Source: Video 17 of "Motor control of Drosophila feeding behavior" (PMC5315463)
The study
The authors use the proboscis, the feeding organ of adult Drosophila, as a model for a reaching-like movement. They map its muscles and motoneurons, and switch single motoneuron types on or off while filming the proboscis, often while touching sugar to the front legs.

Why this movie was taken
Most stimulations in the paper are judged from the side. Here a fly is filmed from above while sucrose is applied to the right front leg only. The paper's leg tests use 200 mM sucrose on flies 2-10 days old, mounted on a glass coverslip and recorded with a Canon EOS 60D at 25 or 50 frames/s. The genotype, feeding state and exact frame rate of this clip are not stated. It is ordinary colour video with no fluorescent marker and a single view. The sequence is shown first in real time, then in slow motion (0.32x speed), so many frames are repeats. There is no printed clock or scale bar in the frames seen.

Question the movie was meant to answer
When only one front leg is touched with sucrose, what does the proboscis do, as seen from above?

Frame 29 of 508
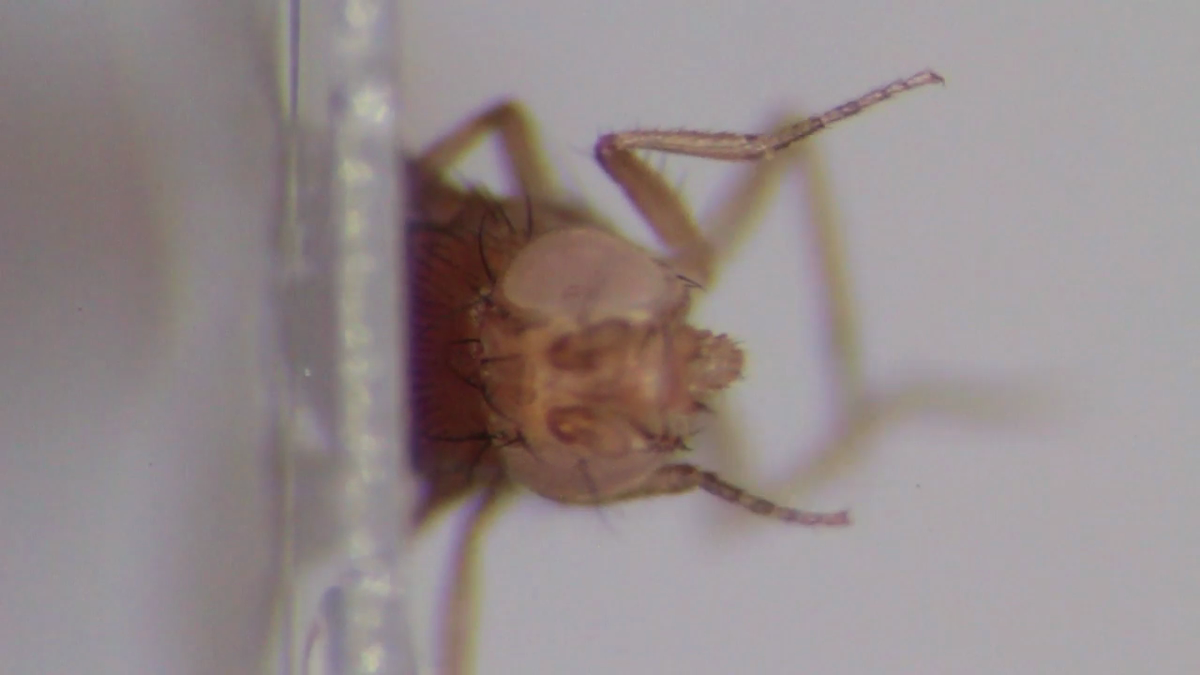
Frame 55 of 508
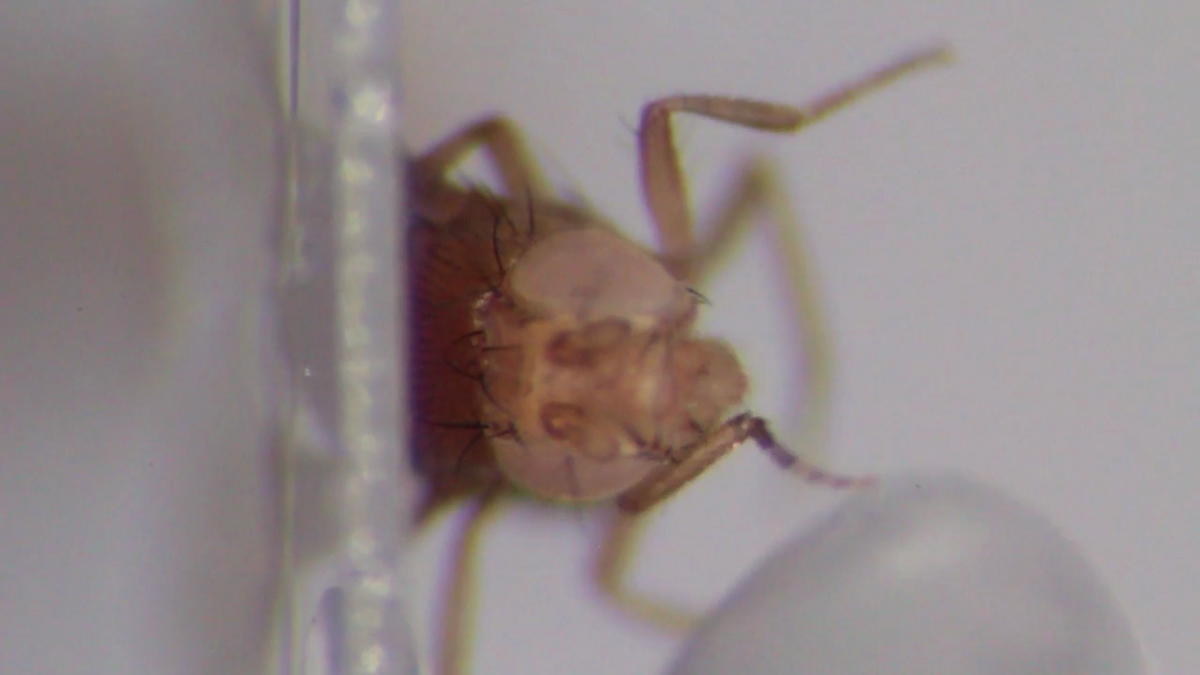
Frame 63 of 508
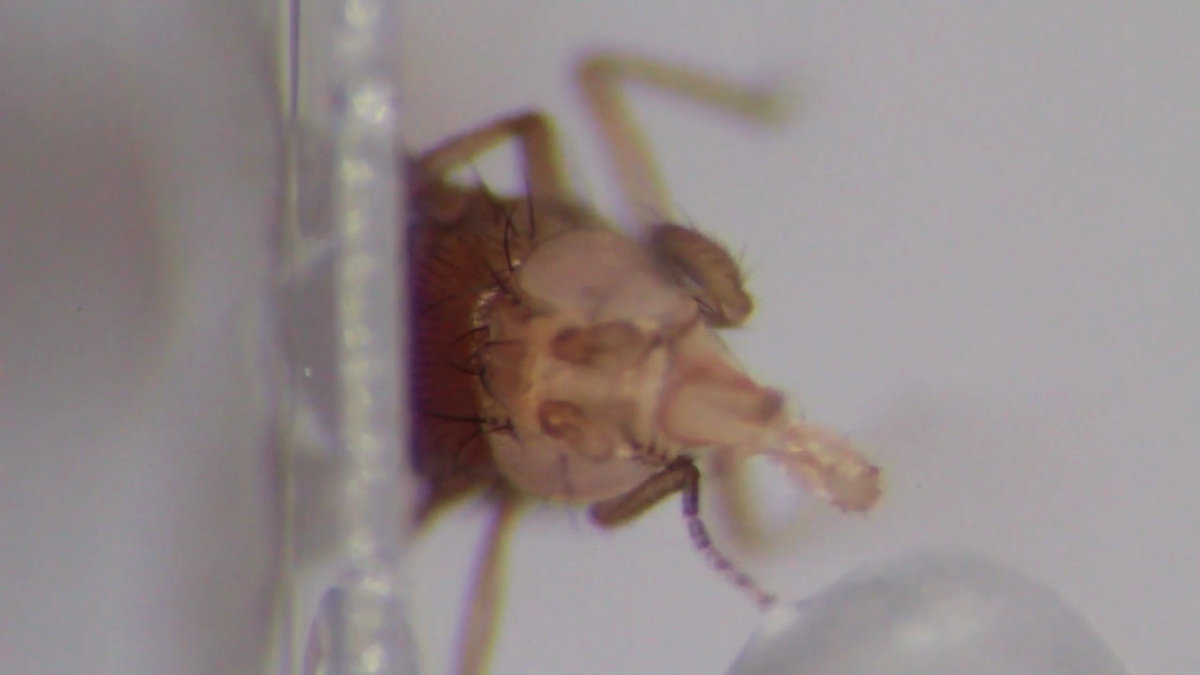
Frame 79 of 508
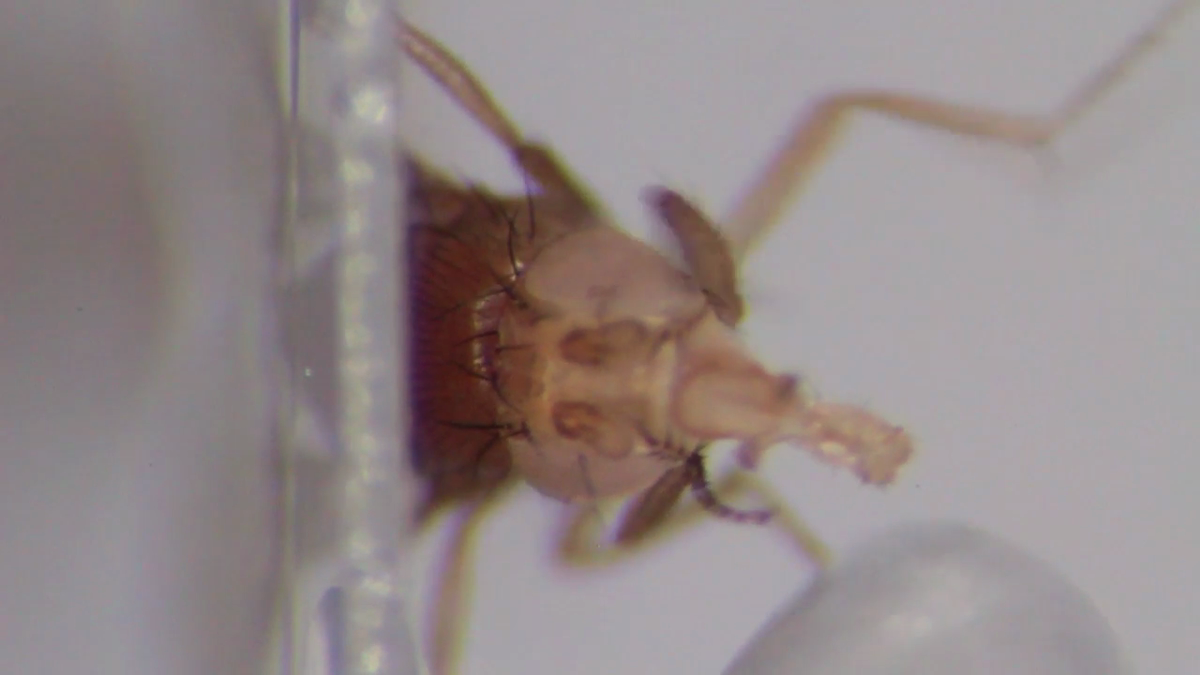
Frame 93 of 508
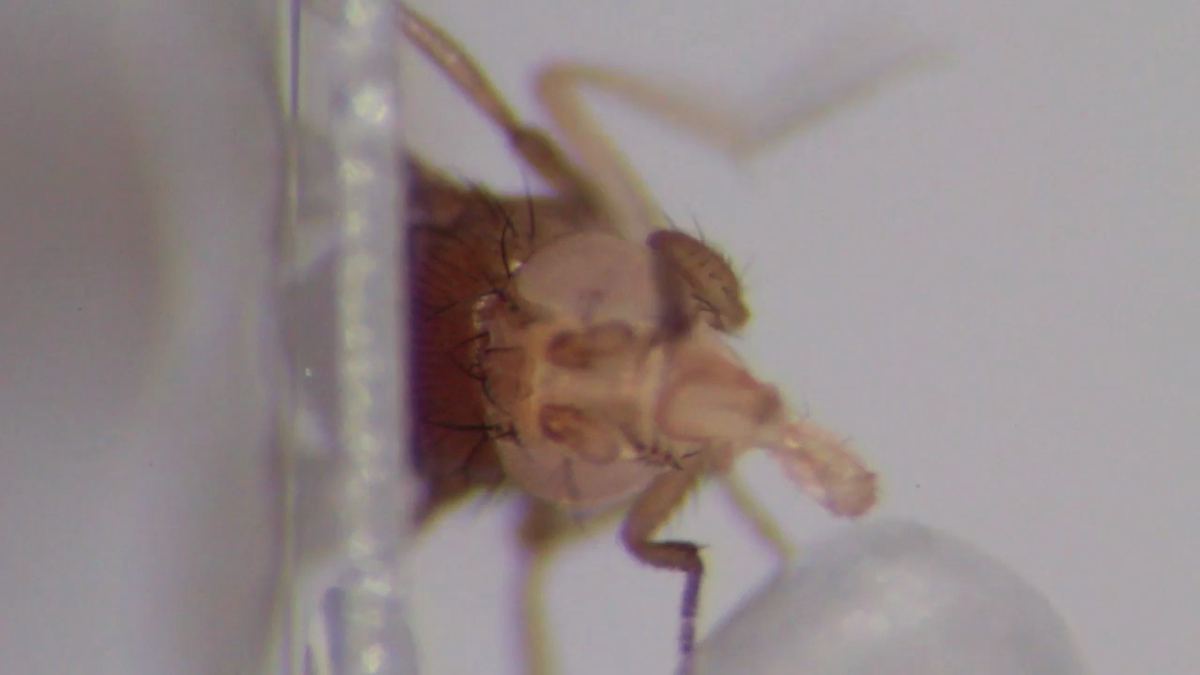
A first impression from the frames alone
The first reach is already aimed rightward when the haustellum emerges, before the labella touch anything. Seen: the rostrum bulges near the midline, then the haustellum unfolds already pointing to the fly's right (58; replay 261) and ends about 30 degrees off midline beside the tarsal tip (63, 275), while the head stays nearly still. There is no straight extension followed by a correction. Established: leg sugar neurons reach the brain, and proboscis muscles are paired left and right. Inference: the side of the stimulated leg is set feed-forward in the haustellum command, while protractor drive starts roughly symmetric. The bias itself is what the clip was filmed to show; the less expected part is that laterality appears late and mainly in the distal segment. Limits: one fly, no left-leg or water trial, possible contact by a second right leg, and the drop itself might be seen, although the pale eyes suggest reduced screening pigment and poor spatial vision.

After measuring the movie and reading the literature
Fly's first reach bends toward the sugared leg
In the one filmed trial, a fly touched with sugar on its right front leg put its feeding organ out nearly straight for one video frame and then swung it about 30 degrees to that side, a sideways reach the authors had already reported in general terms.

The tests that would decide this claim are absent: no left-leg, water or contact-free trial exists in the clip or in the frames viewed of four other movies. What follows rests on 1 reach by 1 fly.

When sugar touched the right front leg, the proboscis swung right. Relative to the head, the tip lay at +5 degrees when the rostrum came out (56), +17 at 57 and +27 to +32 at 58-60, then settled to +16 by 70-85. The head rotated by less than 3 degrees during the swing. The slow replay repeats the same frames.

Two parts of the first reader's claim fail as written. The reach is almost straight for one frame before it turns, and then partly reverses. Nor can it be said to precede contact: the leg's tibia-tarsus joint lies against the emerging proboscis at 55-56, in the same focal plane. Passive pushing would send the proboscis left, but touch could guide it.

The clip's only internal comparison is mixed. With the drop gone the fly extends again, and in the image this looks straight. Corrected for head rotation it is +9 to +18 degrees, no different from the held first reach. So a standing right bias of this fly or view is possible, and the tarsus may still carry sugar. Only the onset swing stands out, by about 10-15 degrees.

Does the sidedness begin in the distal segment? At 56-57 the rostrum's left edge slopes as it does in the later extension, while the haustellum already points right; from 59 the rostrum edge is steeper too. This fits a brief distal lead. But the leg hides the other edge, and a folded haustellum cannot show its direction until it opens after the rostrum. The mechanism is untested.

The likeliest reading is the authors' own. They cite this video and blowfly work for extension toward the stimulated leg, and report that activating one MN2 swings the haustellum to its side in two flies; that line as a whole scored 4 of 67. A later simulation predicts unequal drive of the two rostrum motoneurons from one-sided sugar, which does not favour a purely haustellar signal. Fig 6, Fig 10 and Fig 11 add anatomy, not direction of reach.

What is left as new is small: a frame-by-frame angle from one event. High-speed film from two angles, alternating legs, water and light-only stimulation would be needed. I rate it ordinary, an effect in the source paper with an unproven timing detail.

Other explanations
1. Touch-guided aiming by contact with the tibia/tarsus at 55-60. For: apparent contact before and during the swing; the peak is when labella reach tarsus and drop, and the angle falls as the leg withdraws; at 152-156 the proboscis shifts right with the tarsus alongside. Against: at 57 the tip is already right while clear of the tarsal tip. About 30%; may add to taste.
2. Fixed right bias of this fly or of a tilted view. For: +13 to +18 deg remains in the drop-free extension, equal to the +16 of the held reach. Against: it does not explain the extra 10-15 deg at 58-60, nor the +5 at 56. About 25% as a major contributor to the held angle, 10% as the whole explanation.
3. Head turning. Against: under 3 deg of rotation at 56-60. Under 5%.
4. Passive pushing by the leg. Against: a leg on the right would push left. About 3%.
5. Visual aiming at the drop. For: aim near the drop at 93-123 while the leg moves, though taste or touch fit too. Against: pale eyes suggest poor vision; genotype not stated. About 7%.
6. Separate joint commands, rostrum symmetric and haustellum sided. For: rostrum left edge at 56-57 matches the later extension while the haustellum has already turned. Against: right edge hidden, the rostrum turns by 59, unfolding geometry gives the same picture. About 12%.
(Rivals overlap, so figures need not sum to one.)

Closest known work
- PMC5315463, the source (opened): nearest. Same clip, same directional result, same MN2 idea. Left over: the frame-by-frame angle of one reach and the caution about contact and standing bias.
- PMC11446845 (opened): brain-wide simulation; one-sided sugar input drives the two MN9s unequally, linked by its authors to curved extension toward food with two citations, one being Yetman and Pollack. Same: sided feed-forward drive. Differs: simulation, and it concerns the rostrum motoneuron, which does not favour a purely haustellar signal.
- Yetman and Pollack 1987, blowfly: directional responses to stimulation of identified taste hairs. Not opened; known here from its title and citations.
- PMC7316511 (opened by word search only): motoneurons and joints for proboscis reaching; no one-leg taste test in the passages returned.

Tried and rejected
- My first reading that the later extension is a near-straight control: withdrawn in part. After head correction it is +9 to +18 deg, equal to the held first reach by 150-151.
- Automated haustellum axis from the distal mask: corrupted by tarsus and spread labella (-70 deg at 56, 68 at 153); eye readings used.
- First tip measurement at 55, 58 and 59 included leg (41, 30, 37 deg); replaced by a check.
- First rostrum contour: crop saturated; redone in a check. Its values at 85 and 117 look affected by the left leg or noise (27 and 36 against 44-48 nearby) and are not explained.
- Palp line as a yaw measure: slanted even at 150.
- Leg gap after 56: masks merge.
- Mask tips at 126-129, 132-135, 139-140 and 164-165 in a check fall on legs and were ignored.
- Replay as a second trial: rejected, same frames slowed.
- Head registration correlation falls to 0.85-0.93 in later frames, so the later corrections carry several degrees of error.

